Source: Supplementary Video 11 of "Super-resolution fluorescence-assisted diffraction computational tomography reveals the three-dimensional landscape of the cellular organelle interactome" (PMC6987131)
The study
The authors built a microscope combining label-free optical diffraction tomography (ODT), which maps refractive index in 3D, with 2D super-resolution fluorescence imaging (Hessian SIM). They use it to film organelles and their contacts in living cells, mainly COS-7.

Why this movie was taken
It is one of two examples of contacts between the endoplasmic reticulum (ER) and mitochondria. The cell is apparently an untreated COS-7 cell (not restated for this movie) expressing KDEL-EGFP, an ER marker, shown in red over the grey ODT image. Grey shows refractive index difference (Δn, -0.013 to 0.027); brighter means higher. Mitochondria are not fluorescently labelled; the paper identifies worm-like, bent segments in ODT images as mitochondria. It calls vesicles darker than the cytosol dark-vacuole bodies. Single panel, an enlarged region about 9 µm wide; 50 frames, about 5 s apart, clock 00:00 to 04:05 (min:s). Within each cycle, ODT takes 1.22 s and SIM 0.27 s, so the channels are not exactly simultaneous. Scale bar 1 µm.

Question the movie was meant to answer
How do the ER and a mitochondrion move relative to each other where they meet, and does the mitochondrion's shape change over time?

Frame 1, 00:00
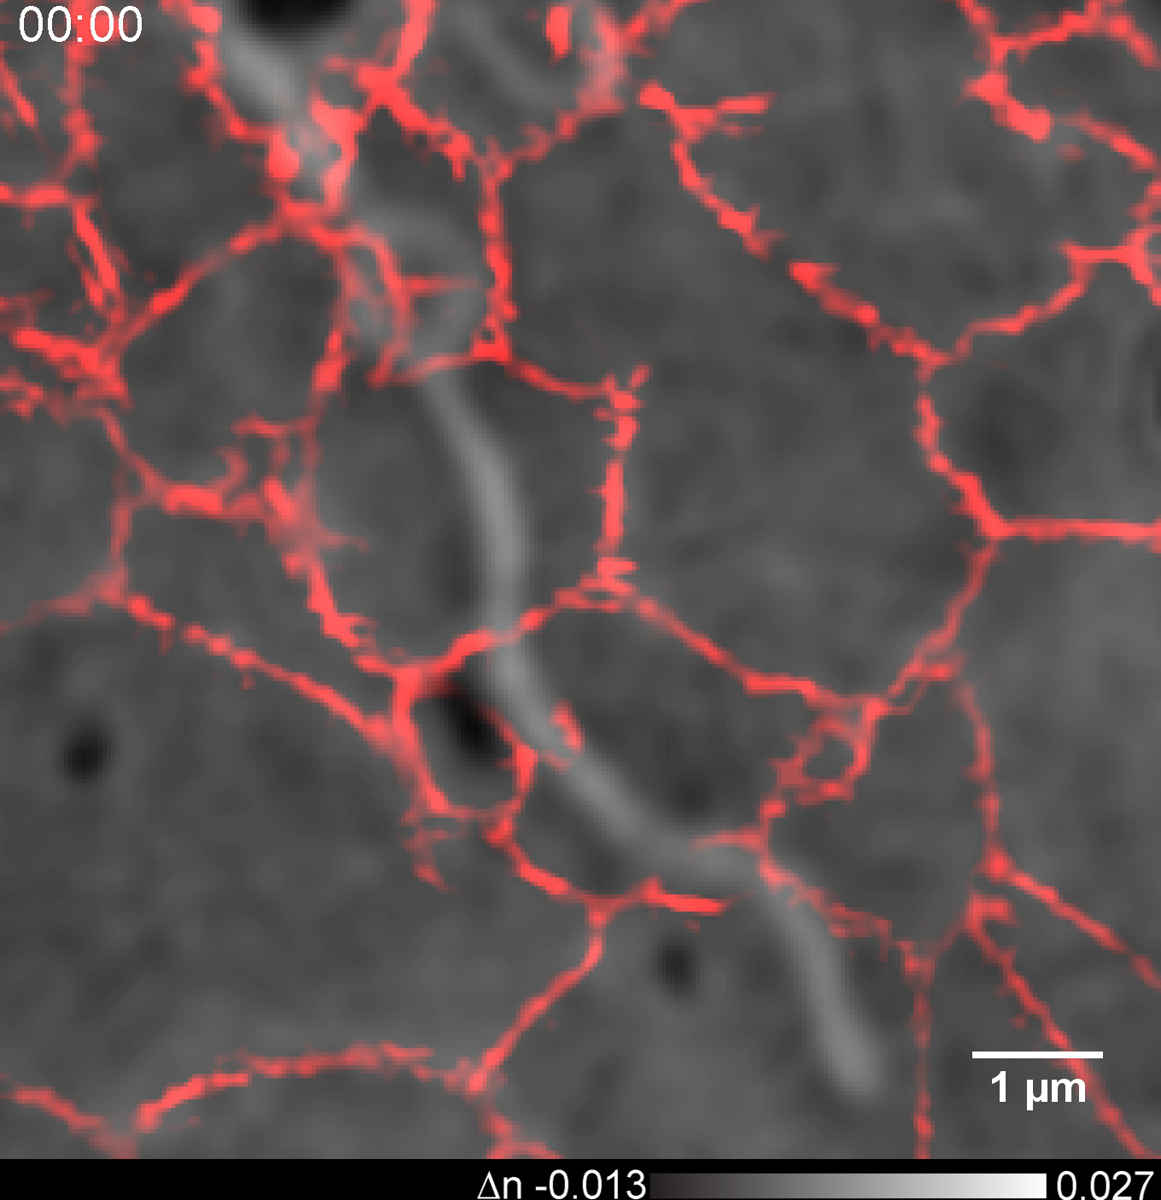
The ER and a mitochondrion share this thin part of a COS-7 cell, and the movie asks whether they move together where they meet and whether the mitochondrion changes shape. KDEL-EGFP fills the ER lumen, revealing tubules joined mostly at three-way junctions into an open polygonal network. The mitochondrion is unlabelled but stands out because its protein-rich matrix and packed membranes raise its refractive index above that of the cytosol. In other work, motors and microtubules move and remodel both organelles, while tethers hold their membranes some 10–30 nm apart for lipid and calcium exchange (PMC7314981); ER tubules also often mark sites of mitochondrial division.

At the start, the mitochondrion is a long, gently bent thread. It runs almost 7 µm from a free tip to a ring nearly 1 µm across, then continues beyond the ring for about 2 µm to the edge of the view. Beneath the ER signal its refractive index stays above the cytosol all the way, so it reads as one organelle. The ring's centre matches the cytosol and its rim is a tubule, so a curled loop is more likely than a swelling, though overlap with a neighbour is possible. ER tubules cross the thread at several points and crowd around and over the loop, making it the richest candidate contact zone. Another ER ring encloses a dark-vacuole body beside the thread, so three organelles meet there. The thread shows no clear break or sharp constriction. Overlap alone cannot prove tethering; sustained joint movement would strengthen the case.

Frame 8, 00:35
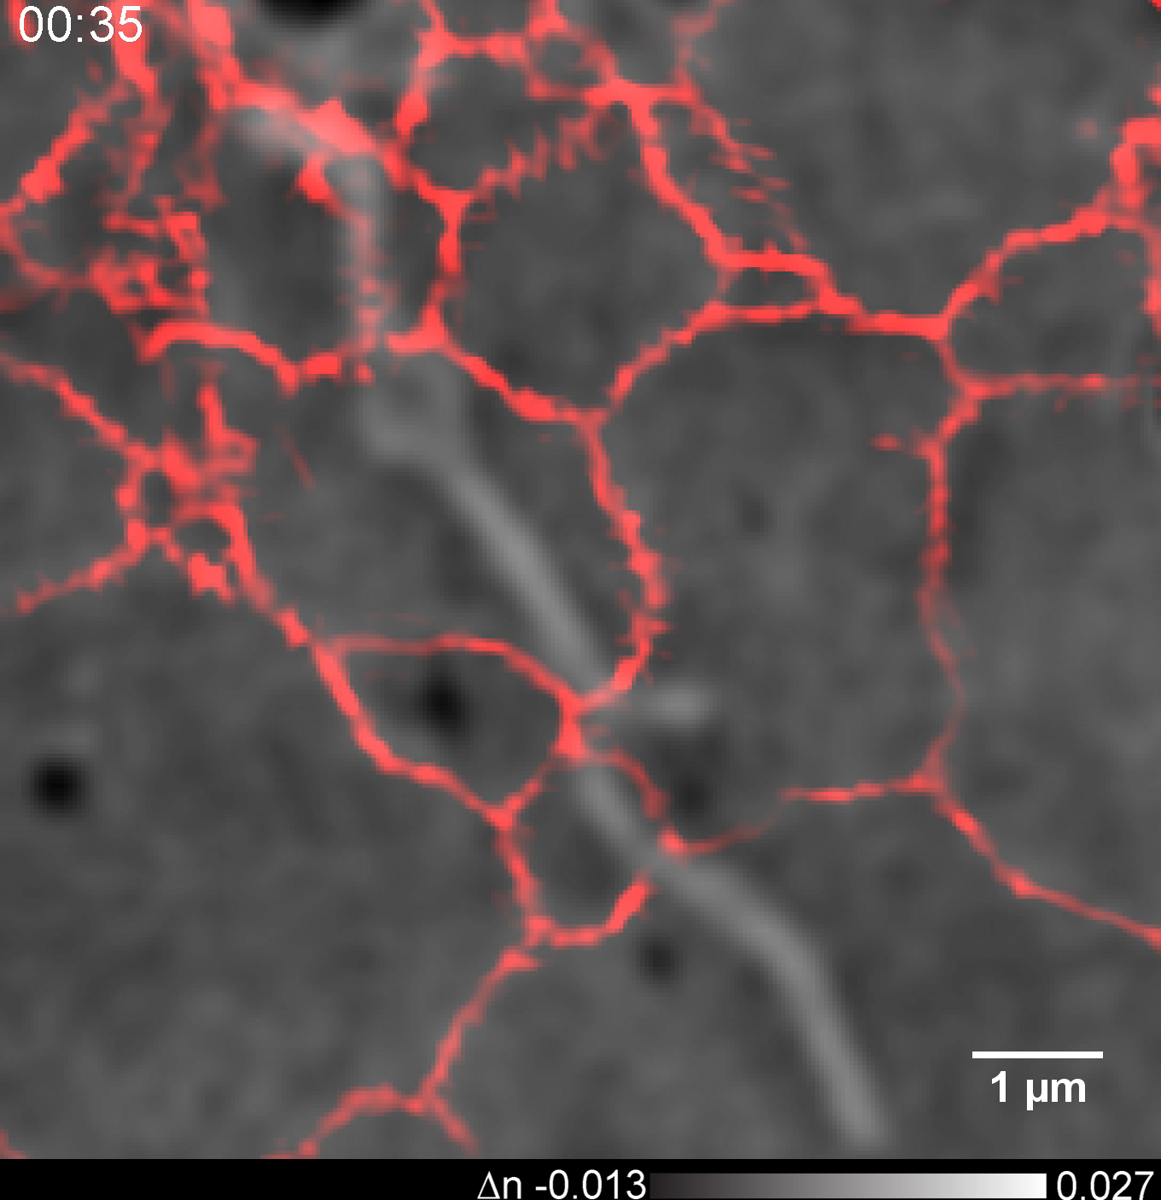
The mitochondrion stretches and reshapes while the ER network rebuilds around it. Its free tip advances to the edge of the view by about 00:10–00:15 and then out of it as the thread straightens by 00:20; the shaft then swings sideways and bends again, suggesting pulling and release, probably by microtubule motors. By 00:30 a thin side branch about 1.1 µm long leaves the shaft beside an ER crossing, and by 00:35 it is shorter and thicker. In COS-7 cells, the kinesin KIF5B extends and retracts thin mitochondrial tubules, often at ER contacts (PMC7478960), so tubulation is a good candidate. Before the branch appears, this stretch is no wider or denser than the rest of the shaft, which argues against a second mitochondrion lying hidden along it, although one moving into focus is possible.

The loop keeps its ER tubules through 00:25, then opens into a nearly plain tubule as the thread pulls taut at 00:30. By 00:35 a loop has re-formed closer to the branch, beyond the ER junction, with tubular mitochondrion on both sides. So rapid a change fits a curled tubule better than a swelling, and its ER overlap was not maintained. Elsewhere ER polygons open, merge and shift within seconds, including loss of a small ring, while an ER junction now sits on the shaft near the dark-vacuole body. No division is visible.

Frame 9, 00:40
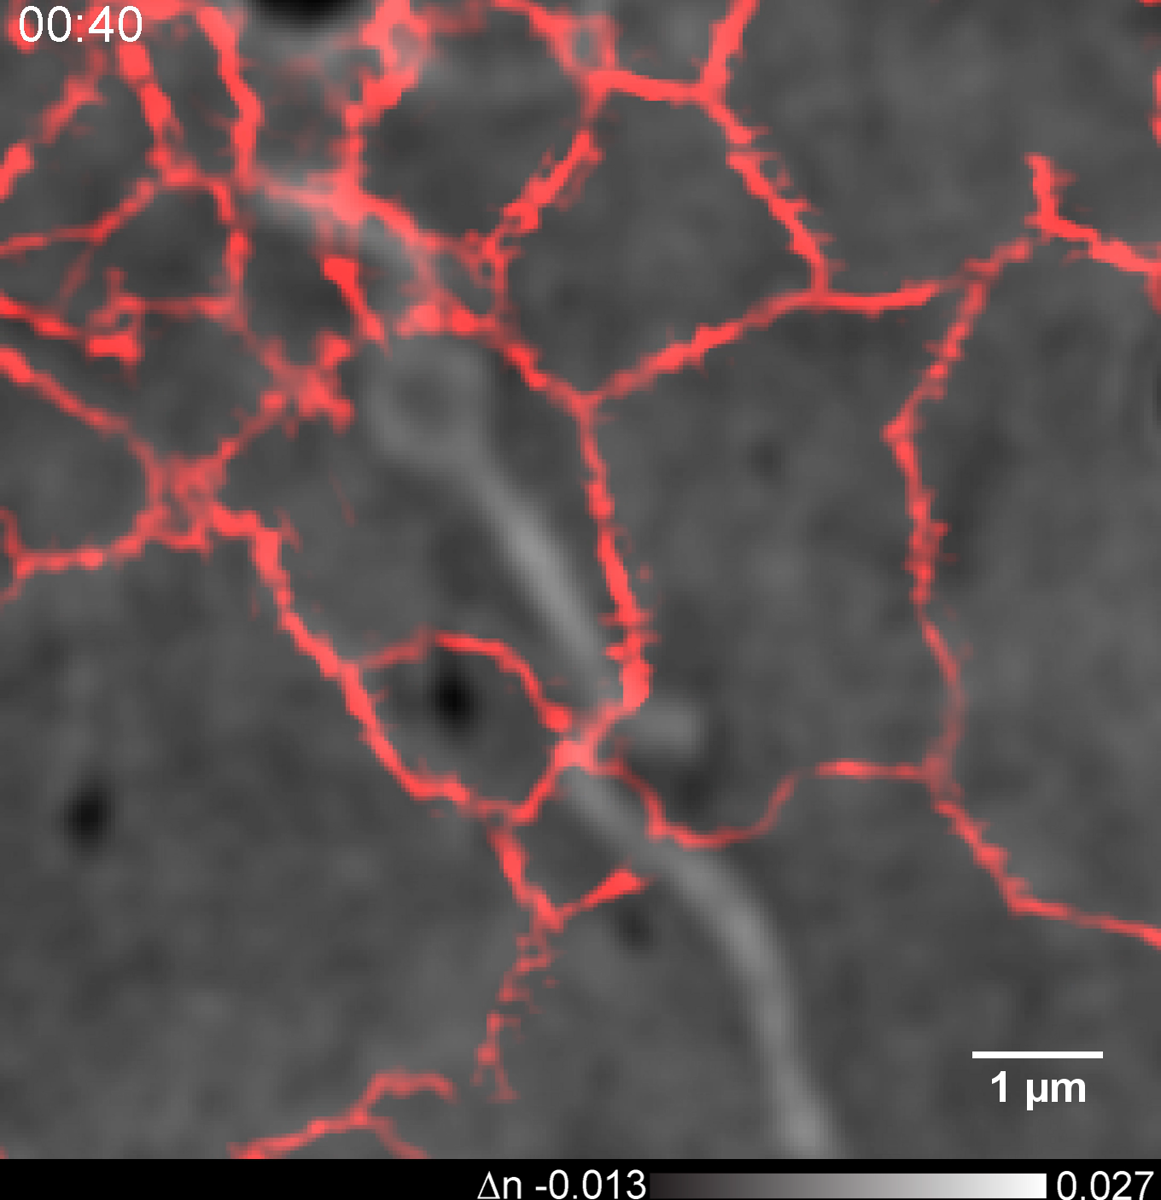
The mitochondrion's bulge rounds up into a clear ring just under 1 µm across. Its centre has about the refractive index of the cytosol and its rim is an ordinary tubule, so it is more likely a tubule curled into a tight loop than a swollen stretch with diluted matrix. ER tubules cap its far side, where the mitochondrion beyond has swung from an upright stretch to a slanting one, with an ER tubule following its new course. That suggests linked movement, though both could be pulled along the same microtubules.

The stronger hint of coupling is farther down the shaft: the side branch and the ER junction at its base both shift about 0.2 µm down the shaft, away from the ring, and stay together. The shaft's far part, where it leaves the view, swings sideways by about 0.4 µm, so the shaft is flexing while this contact persists.

Away from the mitochondrion, a small ER polygon closes into one tubule, small rings condense into a compact junction, and one tubule seems to lose its link. The mitochondrion shows no division.

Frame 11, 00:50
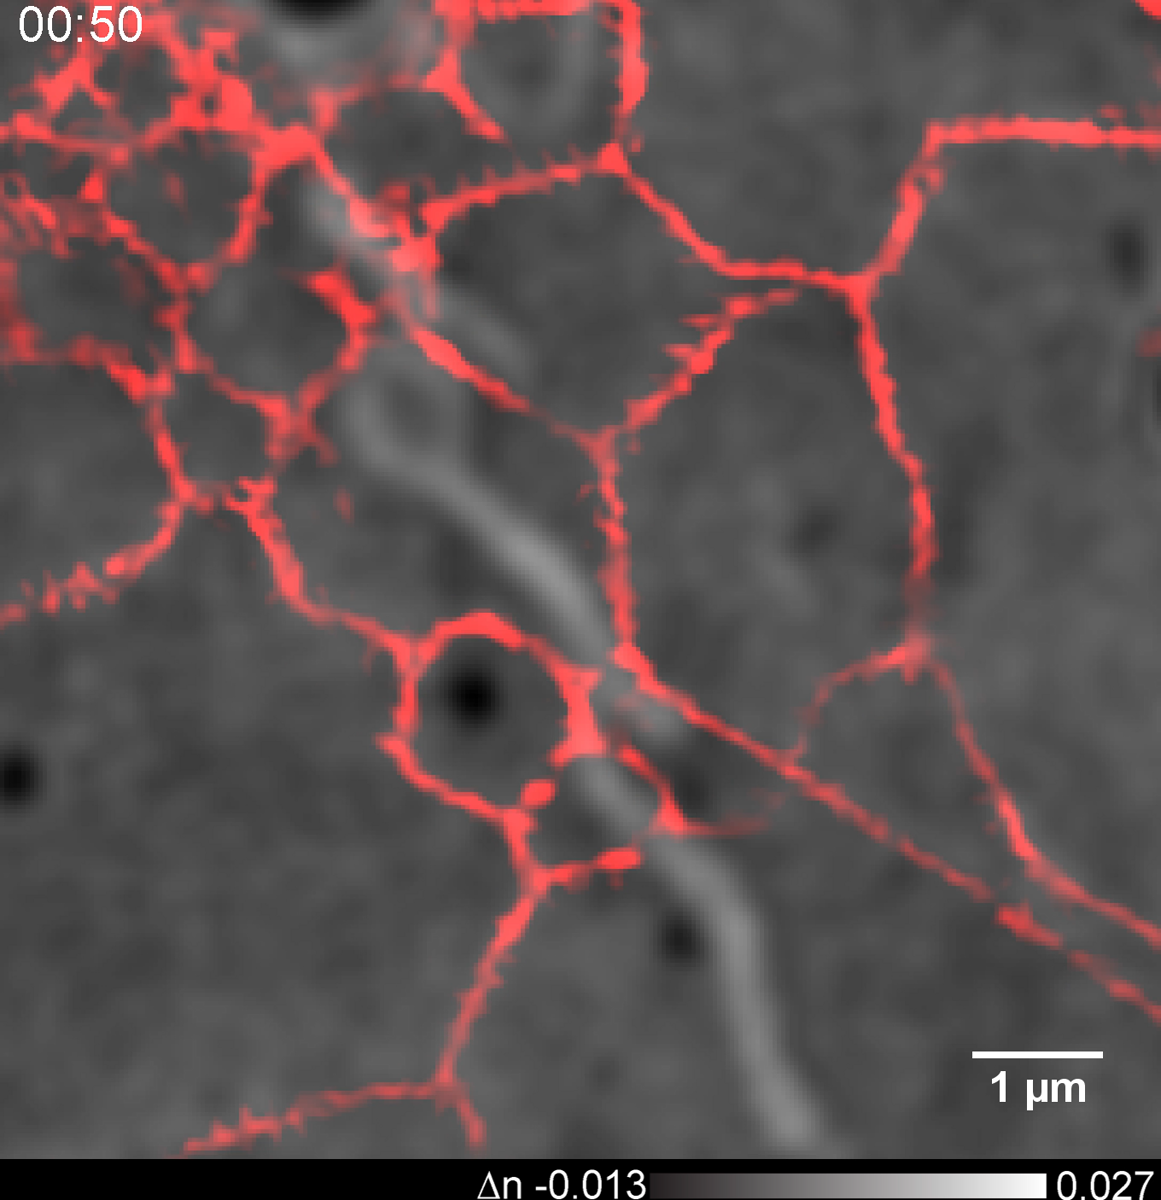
The mitochondrion sends out a second short side arm at its upper ER-rich site while the ER lays a new path across the lower side-branch site. By 00:45 the upper stretch has a short arm that passes the outer side of the ring, and by 00:50 upper stretch and arm form one rod ending in the arm's rounded tip. The ring keeps its shape and its cytosol-like centre, and beneath the ER its top still meets the rod. This fits one branched, curled organelle, although a neighbour crossing over the ring would look similar.

The lower side branch shortens and swings down the shaft, now almost in line with the upper shaft. The ER junction stays on the shaft beside it, so contact outlasts the reshaping. Beneath the ER, the link to the lower shaft remains denser than cytosol but dimmer than either shaft; division is not shown.

Between 00:45 and 00:50, a straight ER tubule about 5 µm long appears from this site, probably drawn along a microtubule, while part of the older curved link fades. The ER ring around the dark-vacuole body tightens to about 1.4 µm.

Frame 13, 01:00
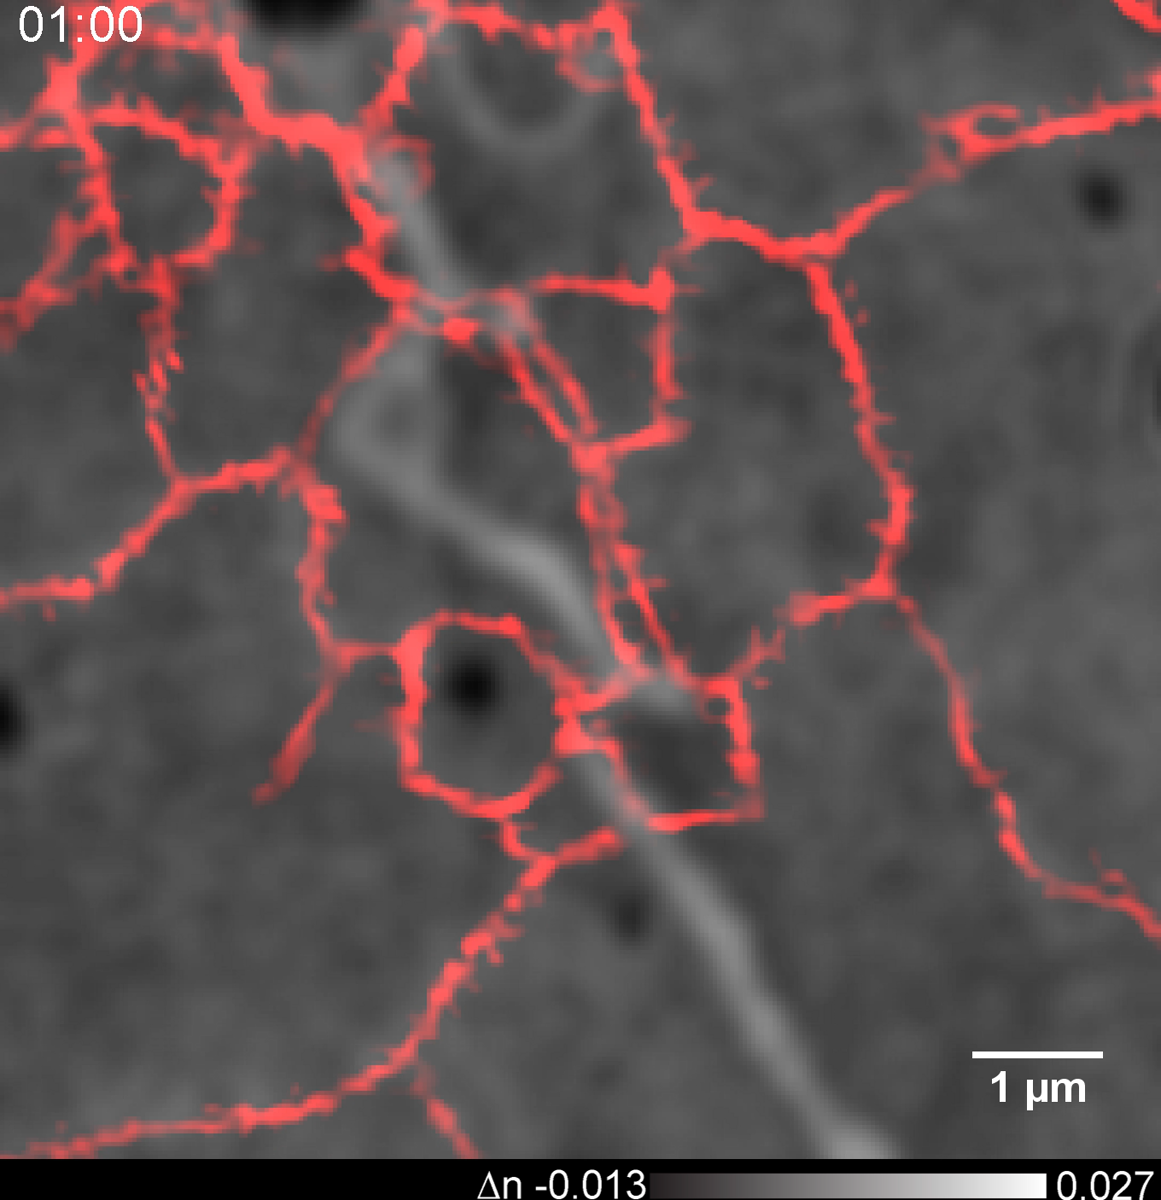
The mitochondrion's upper rod swings upright and pivots at its junction with the loop, while an ER junction stays over that point. The rod's short side arm keeps a rounded tip at 00:55 and persists at 01:00, partly under ER, while the rod leads down into the top of the loop. The three stretches meet at one place, which favours one branched organelle, and the ER junction may be tethered there because it stays as the rod pivots.

Below, the lower shaft straightens and its far part swings about half a micrometre sideways, consistent with a changing pull or released bending. At the other ER contact, the upper shaft leads into the side branch while the lower shaft begins to one side under ER. The join there is dimmer at 01:00 than at any earlier time but still denser than cytosol, so a narrowing neck or two abutting mitochondria are both possible and division is unproven.

The long straight ER tubule is gone by 00:55. By 01:00 a small ER polygon surrounds the side-branch site, with paired tubules leading to it. The ring around the dark-vacuole body persists.

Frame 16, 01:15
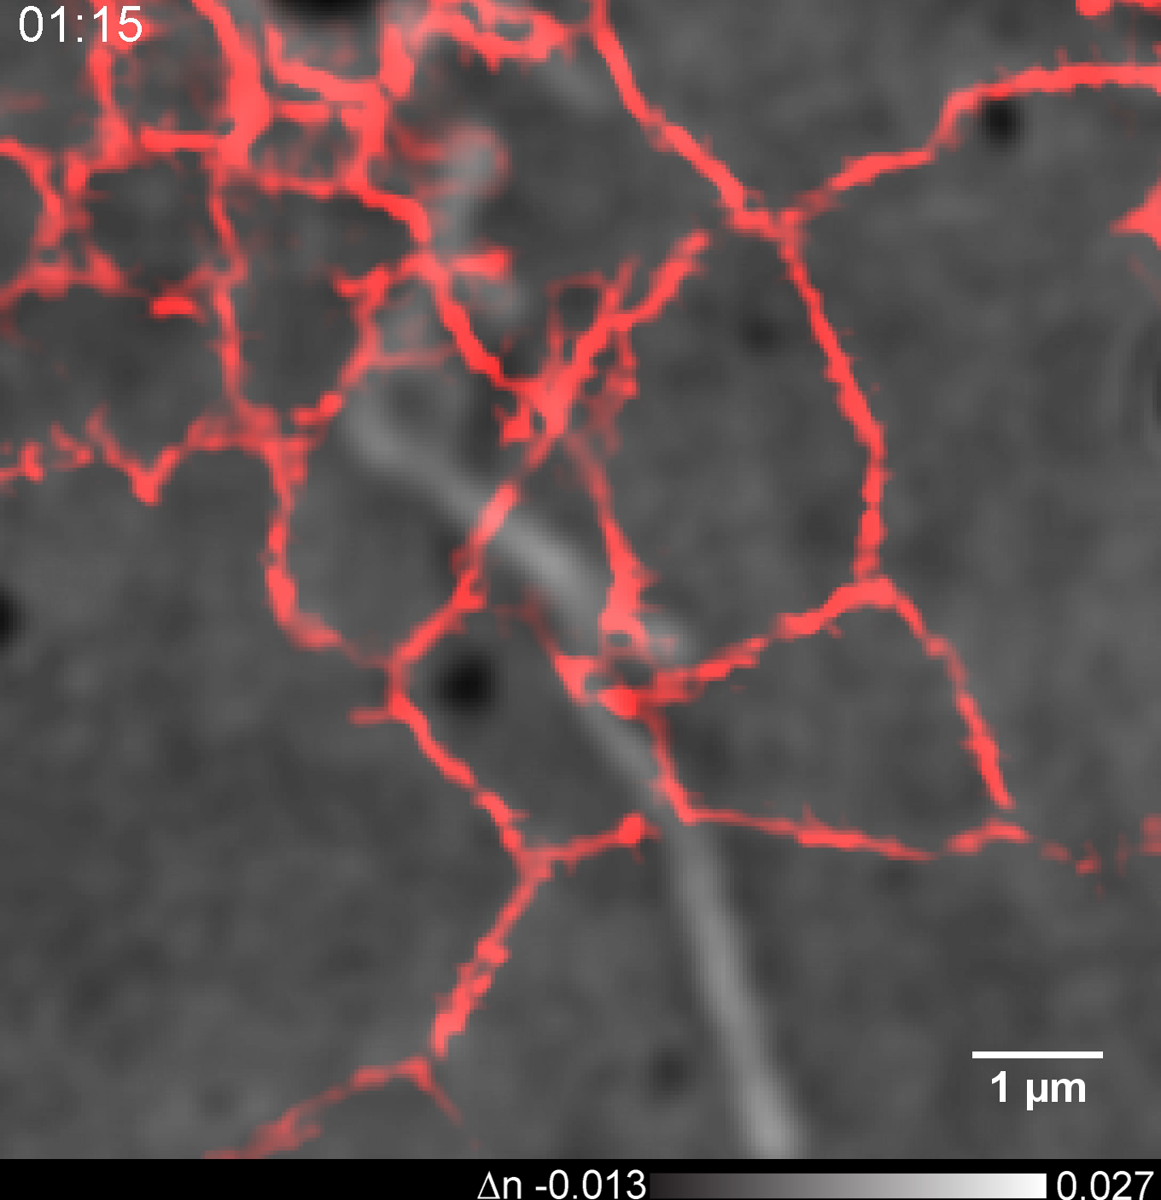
The ER and mitochondrion show their closest joint movement yet at the rounded end of the upper rod. A faint ER hoop curls around that end and stays with it as it swings nearly 0.8 µm from its 01:00 position, which supports tethering, though shared microtubule pulling is possible. Beneath the ER the rod still runs into the loop and keeps its short side arm. The ER over their junction has meanwhile rearranged into a diagonal tubule, so the junction I proposed as a tether there looks less stable.

The lower shaft keeps swinging, its far part moving about half a micrometre and leaving a bend near an ER crossing. From that crossing, a short ER projection at 01:10 is replaced by 01:15 with a tubule reaching the neighbouring ER, probably by rapid extension and fusion.

The side branch keeps its ER junction while the small polygon collapses. The dark-vacuole body hardly moves as its ER ring opens and reshapes, arguing against tight coupling there. Division is not visible.

